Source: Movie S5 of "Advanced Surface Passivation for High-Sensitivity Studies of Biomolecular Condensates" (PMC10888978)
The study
The authors coat glass with the surfactant Pluronic F127 to limit sticking of protein condensates, anchor condensates through biotin-NeutrAvidin, and use this for imaging, including single-molecule tracking.

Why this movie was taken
It follows single polySIM molecules in condensates made from purified polySUMO and polySIM (no cells). For tracking, 0.1% of polySIM carries Atto 647N; 1% of polySUMO carries biotin for anchoring. Imaging was by HILO microscopy at 50 Hz (20 ms per frame); playback is stated as ten times actual speed. The first 100 frames of each recording were discarded so that only newly entered polySIM was analysed. Only tracks classed as immobile (average velocity below 3 μm/s, at least 6 detections) are meant to be shown. Single panel; blue is probably the fluorescence signal in false colour and green the computed tracks, but no colour key is given. No clock or scale bar is visible.

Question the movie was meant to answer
Where in the condensates are the polySIM tracks classed as immobile found?

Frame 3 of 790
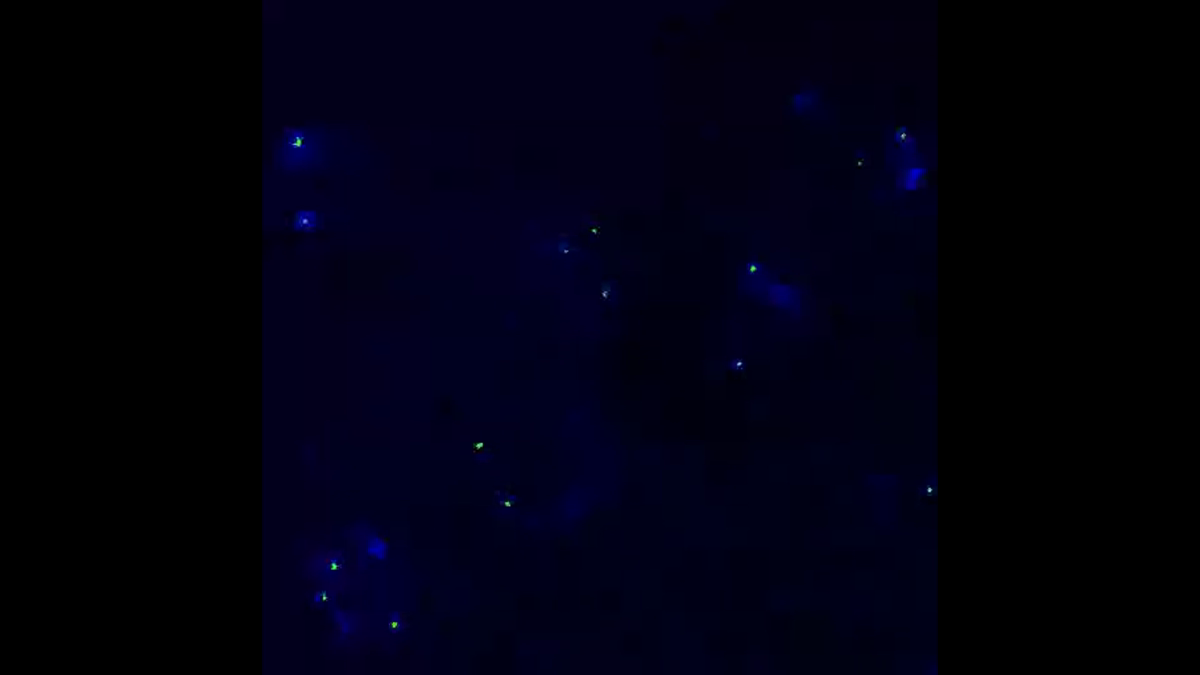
The system is a purified two-protein condensate: polySUMO carries repeated SUMO domains and polySIM repeated SUMO-interacting motifs. Each SUMO-SIM contact is known to be weak and reversible, but the many sites on each chain let the proteins cross-link into a dense phase that exchanges molecules with the surrounding solution. A few biotinylated polySUMO chains anchor the droplets through NeutrAvidin, while Pluronic F127 limits sticking to the glass. Because only one polySIM in a thousand carries Atto 647N, individual molecules can be followed among unlabelled neighbours, and the test is where the slow ones sit.

At this moment, about a dozen polySIM molecules appear held in place: their tracks are tight knots, as expected if each stays confined over several 20 ms exposures. The 3 μm/s cutoff equals about 60 nm per frame, so "immobile" here allows small jitter or slow motion. Some knots lie within diffuse signal and others show almost none, while several diffuse patches carry no track; these are probably out-of-focus or fast-moving labelled polySIM. The bulk condensate is not separately marked, so droplet edges cannot be drawn, and a molecule bound within the network cannot yet be told from one stuck to the glass.

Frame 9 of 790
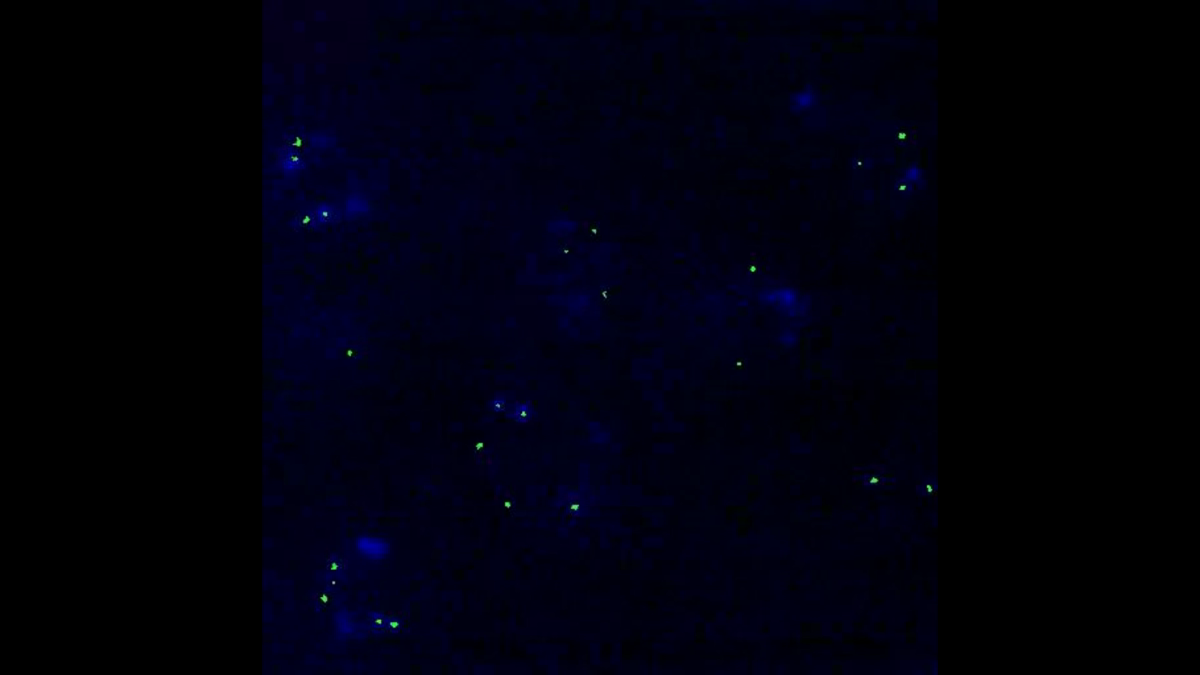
More polySIM molecules become briefly held: about ten new compact tracks join the original fifteen or so. Each probably reports a labelled chain that slowed after several SIMs engaged SUMO domains at once, although sticking to residual bare glass would look alike.

One isolated molecule has a bright spot beneath its track at first, then loses the spot while the track stays. Tracks therefore accumulate on the display, which corrects my earlier reading: a track without signal marks where a molecule was held before it unbound, left focus, blinked or bleached, so not all of the dozen need have been held together.

Several new tracks lie close beside older ones, as expected if successive molecules stop within the same condensates, while a few are isolated. Some diffuse patches persist without tracks, consistent with polySIM still moving inside droplets. The sites are too few to tell droplet edge from interior.

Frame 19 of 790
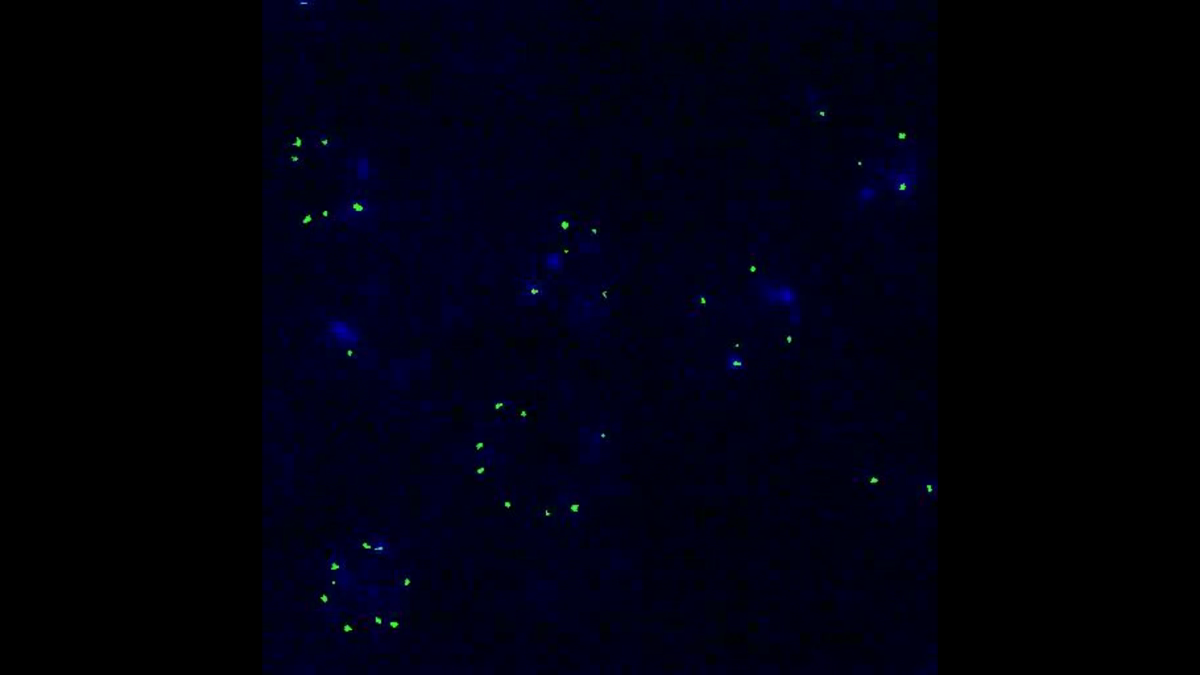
Newly arriving polySIM is being held mainly around the edges of condensates. About 25 tracks have become roughly 40, and the new ones fill in rings. The clearest ring gains holding sites along both poles and one side, while its interior holds no track, and a second, larger arc is closing the same way. Droplet edges, which I could not place before, can now be inferred.

Sticking at random to bare glass would not draw rings. Molecules from solution meet the interface first and may be caught by free SUMO sites there, or bleach before going deeper. Trapping where the droplet meets the glass remains possible.

Several diffuse patches I took for moving or defocused molecules gained compact tracks at the same spots, so at least some were molecules already being held. Holding times differ: in one neighbouring pair, one spot fades well before the other, through unbinding, blinking or bleaching.

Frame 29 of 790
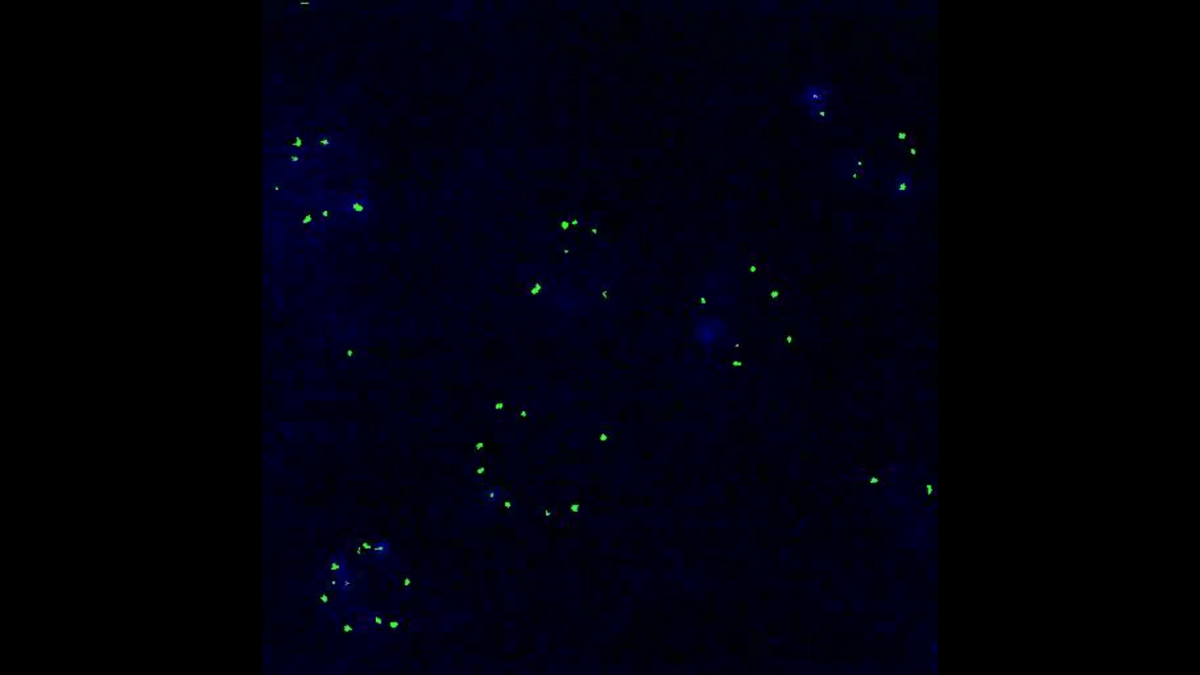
Labelled polySIM keeps being captured mostly at condensate edges, with about nine new tracks, most of them extending the outlines inferred earlier. One new site lies on the large arc and others join the clusters on either side. In the right-central group, a new site sits inward from the flank, and the clearest ring now has a small track well inside its outline, so holding is favoured at the edge rather than exclusive to it. A molecule on the droplet's upper or lower surface could also project there.

Some molecules are held much longer than others. Signal persists at the top of the clearest ring and in the left cluster throughout, while the molecule on the large arc's far side goes dark within a few frames. Differences in the number of engaged SIMs could explain this, as could blinking or bleaching.

One bright diffuse patch remains nearly in place, then vanishes without a track. It is probably defocused polySIM that escaped tracking, so the map may miss molecules held outside focus.

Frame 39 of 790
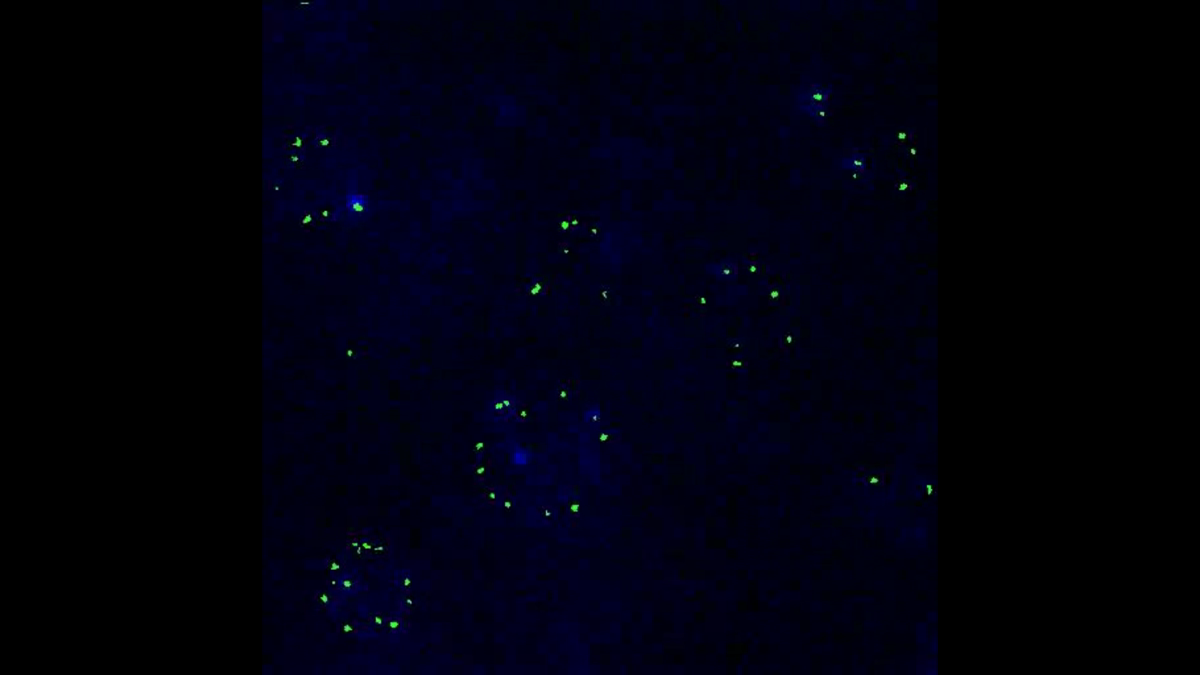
Condensate edges keep capturing polySIM: all six new tracks lie on outlines already inferred. The large arc gains three across its formerly open top and is now a nearly complete ring, while the clearest ring gains two and the right-central ring one. Such filling of predicted gaps strengthens the case for edge-favoured holding over random sticking to glass.

The interior is not empty of polySIM. Inside the large ring a bright diffuse patch appears and shifts slightly without gaining a track, so it may be a defocused or more mobile molecule that the immobile filter leaves out. In the clearest ring, the interior molecule's track thickens but stays compact, supporting some holding there.

Holding times still vary: one molecule at the large ring's top lights up and goes dark within a few frames, while one at the upper right stays lit throughout. The left-cluster signal I called persistent fades, then returns brighter and slightly offset from its unchanged track, so it may be a second, untracked molecule, or blinking.

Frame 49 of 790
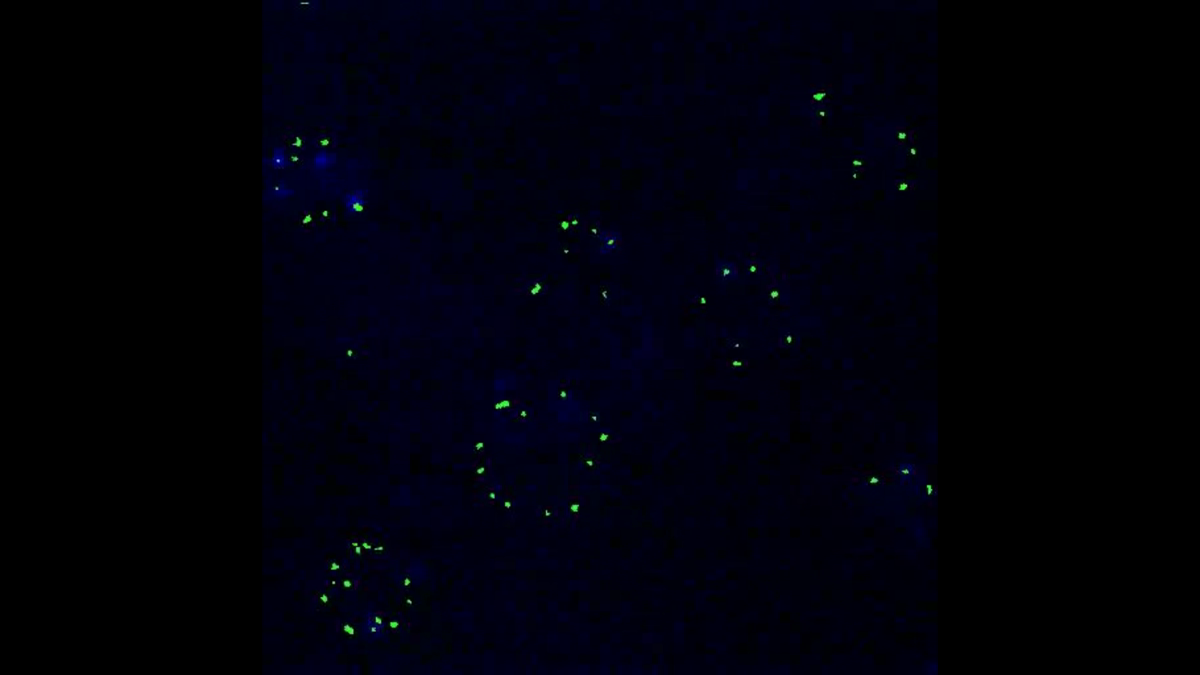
Condensate edges remain the favoured holding places as labelled polySIM molecules replace one another. Three of about five new compact tracks extend inferred edges: one at the base of the clearest ring, one lengthening the central group's arc, and one on the left cluster's outer side. A fourth lies inward of the large ring's right flank, nearly three-quarters of the way out from its centre, so it is not a clear edge site. The fifth, between two older tracks at the lower right, may begin another outline. With so few tracks, the central arc is still only a probable droplet edge.

Capture is often brief. The large-ring newcomer lights up and goes dark within this interval, and the lit molecules at the upper right also disappear, while the left-cluster signal persists. Signal returns at an older site on the right-central ring, which could be blinking, rebinding or a second molecule held nearby.

At the large ring's top, two neighbouring tracks fuse into one elongated band before the signal fades. This may be slow movement along the interface or overlapping captures. The interior patch vanishes without a track, so it adds no evidence for holding there.

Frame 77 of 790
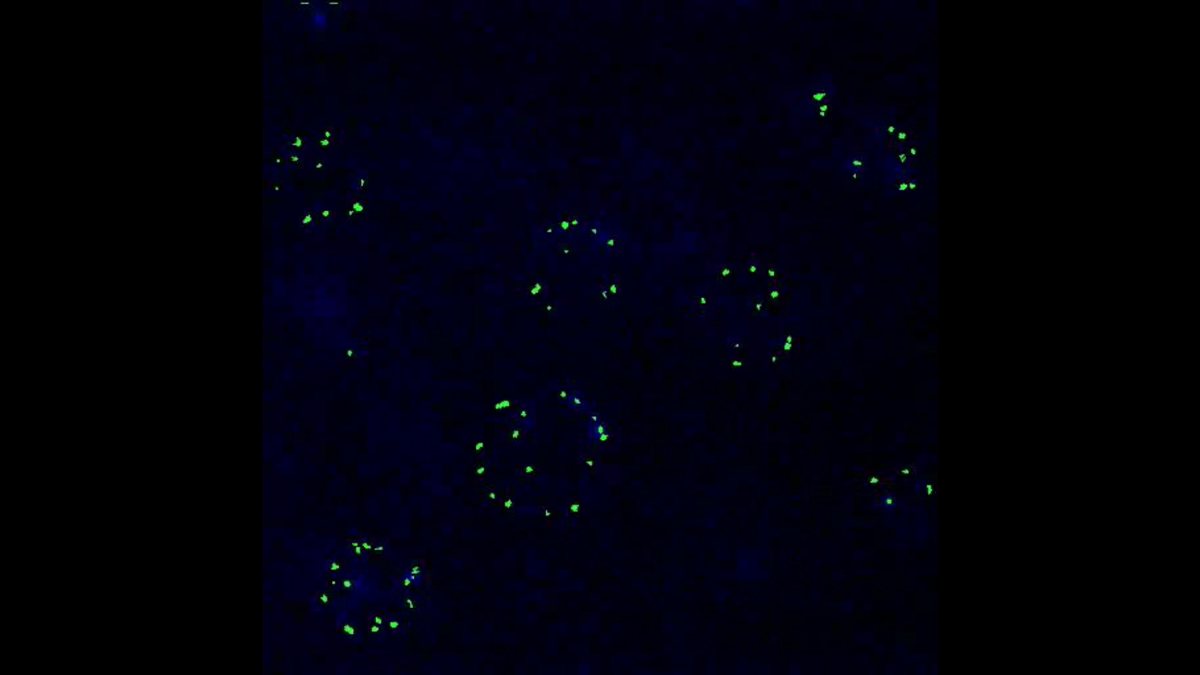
PolySIM is still being held mostly at condensate edges, but this interval adds clear holding inside them too. Of about twenty new tracks, most sit on inferred outlines. The central group gains three in its gaps and now reads as a ring, so its arc was probably a true droplet edge. The upper-right pair gains several more on its far flank, and the lower-right group gains one below its older tracks.

The large ring gains two tracks well inside its edge, and the right-central ring gains one. One large-ring site begins as a diffuse patch in the interior and then yields a compact track there before its signal fades, probably one molecule slowing as its SIMs engage SUMO, though two molecules in succession are possible. Projection from the upper or lower surface also remains possible.

Holding times still differ: a molecule on the large ring's right flank stays lit through much of the interval, while a bright patch beside the isolated site disappears without a new track.

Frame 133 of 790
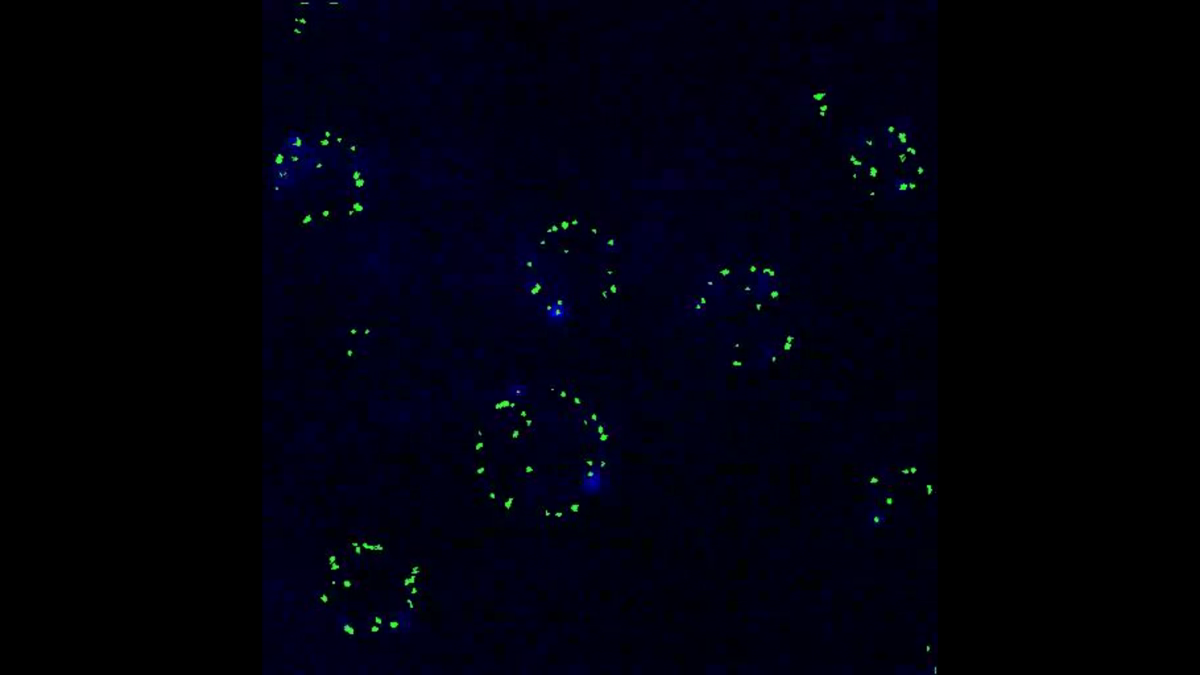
Condensate edges keep capturing polySIM, and the outlines are now closing across the whole field. Of more than thirty new tracks, most fill gaps: the left cluster and upper-right group now read as rings, the central ring gains sites on both sides and its base, and the large ring gains several on its flanks, top and bottom. Independent droplets repeating this pattern makes interface-favoured holding more convincing.

The interiors remain sparsely occupied rather than empty, with single new inner tracks in the large, right-central and upper-right rings. Diffuse patches appear at different places inside the large ring without leaving tracks there, probably labelled polySIM that is more mobile or out of focus.

At the central ring's base, one molecule is held and goes dark, then a second track forms beside it and brightens, suggesting successive captures or rebinding nearby. Two tracks join the formerly isolated site, so that site may mark a small condensate rather than chance sticking to glass.

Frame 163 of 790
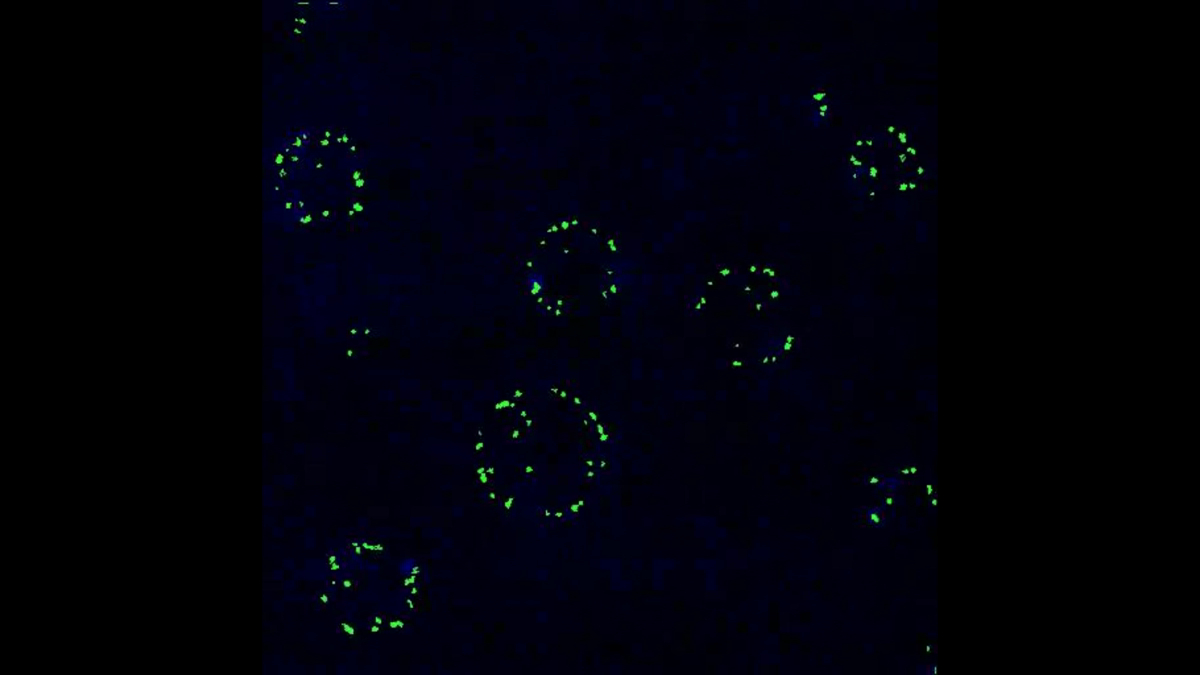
Condensate edges continue to capture polySIM, and this interval adds no clear new holding deep inside any droplet. About ten new compact tracks lie on or just inside existing outlines. The left ring gains sites along its top and lower-left side, the large ring gains a pair on its left flank, and the others extend the central, right-central, upper-right and lower-right groups.

Capture often looks brief. Several molecules light up around the left and large rings early on, then nearly all go dark within a few frames, some leaving tracks. A bright patch at the left ring's base leaves none, probably because that molecule was too mobile, defocused or short-lived to qualify.

On the central ring's left flank, signal returns at an older site and stays while the track there enlarges and another forms just below. That fits rebinding or a second molecule using the same stretch of interface, perhaps where free SUMO sites are plentiful; blinking could also restore the signal. The small isolated site gains nothing, so its identity as a condensate remains unproven.

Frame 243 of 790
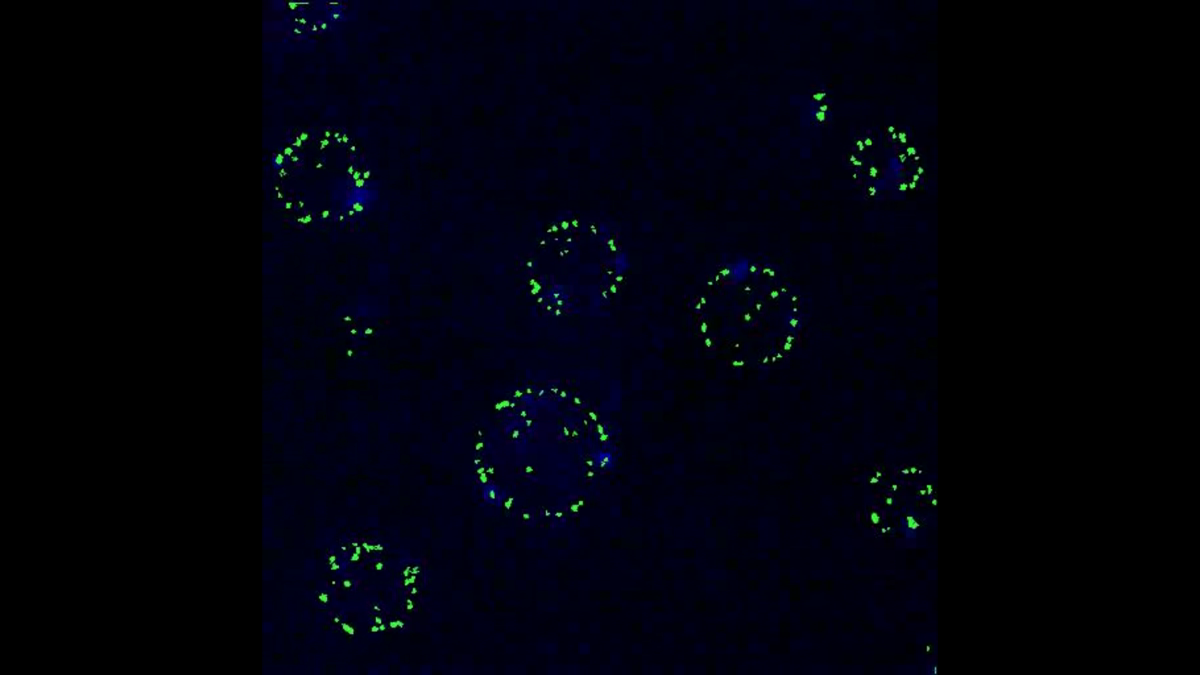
PolySIM is still caught mainly at condensate edges, and the remaining gaps are closing. The right-central ring gains sites on both flanks, the large ring closes its top, and the lower-right group fills its base, so it now reads as a ring. New sites at the upper-left corner form an arc, probably a condensate cut by the field edge.

Some molecules are also held inside. In the right-central ring, a diffuse interior patch precedes a compact track at the same spot, again consistent with a chain slowing as its SIMs engage SUMO. The large and lower-left rings gain inner sites too, yet interiors stay sparse despite their greater area.

On the right-central ring's left flank, one site lights up, signal then lies just above it, and a second track forms there. That could be one molecule released and recaptured along the interface, or two successive captures. The small isolated site gains a fourth track, modestly supporting a small condensate.

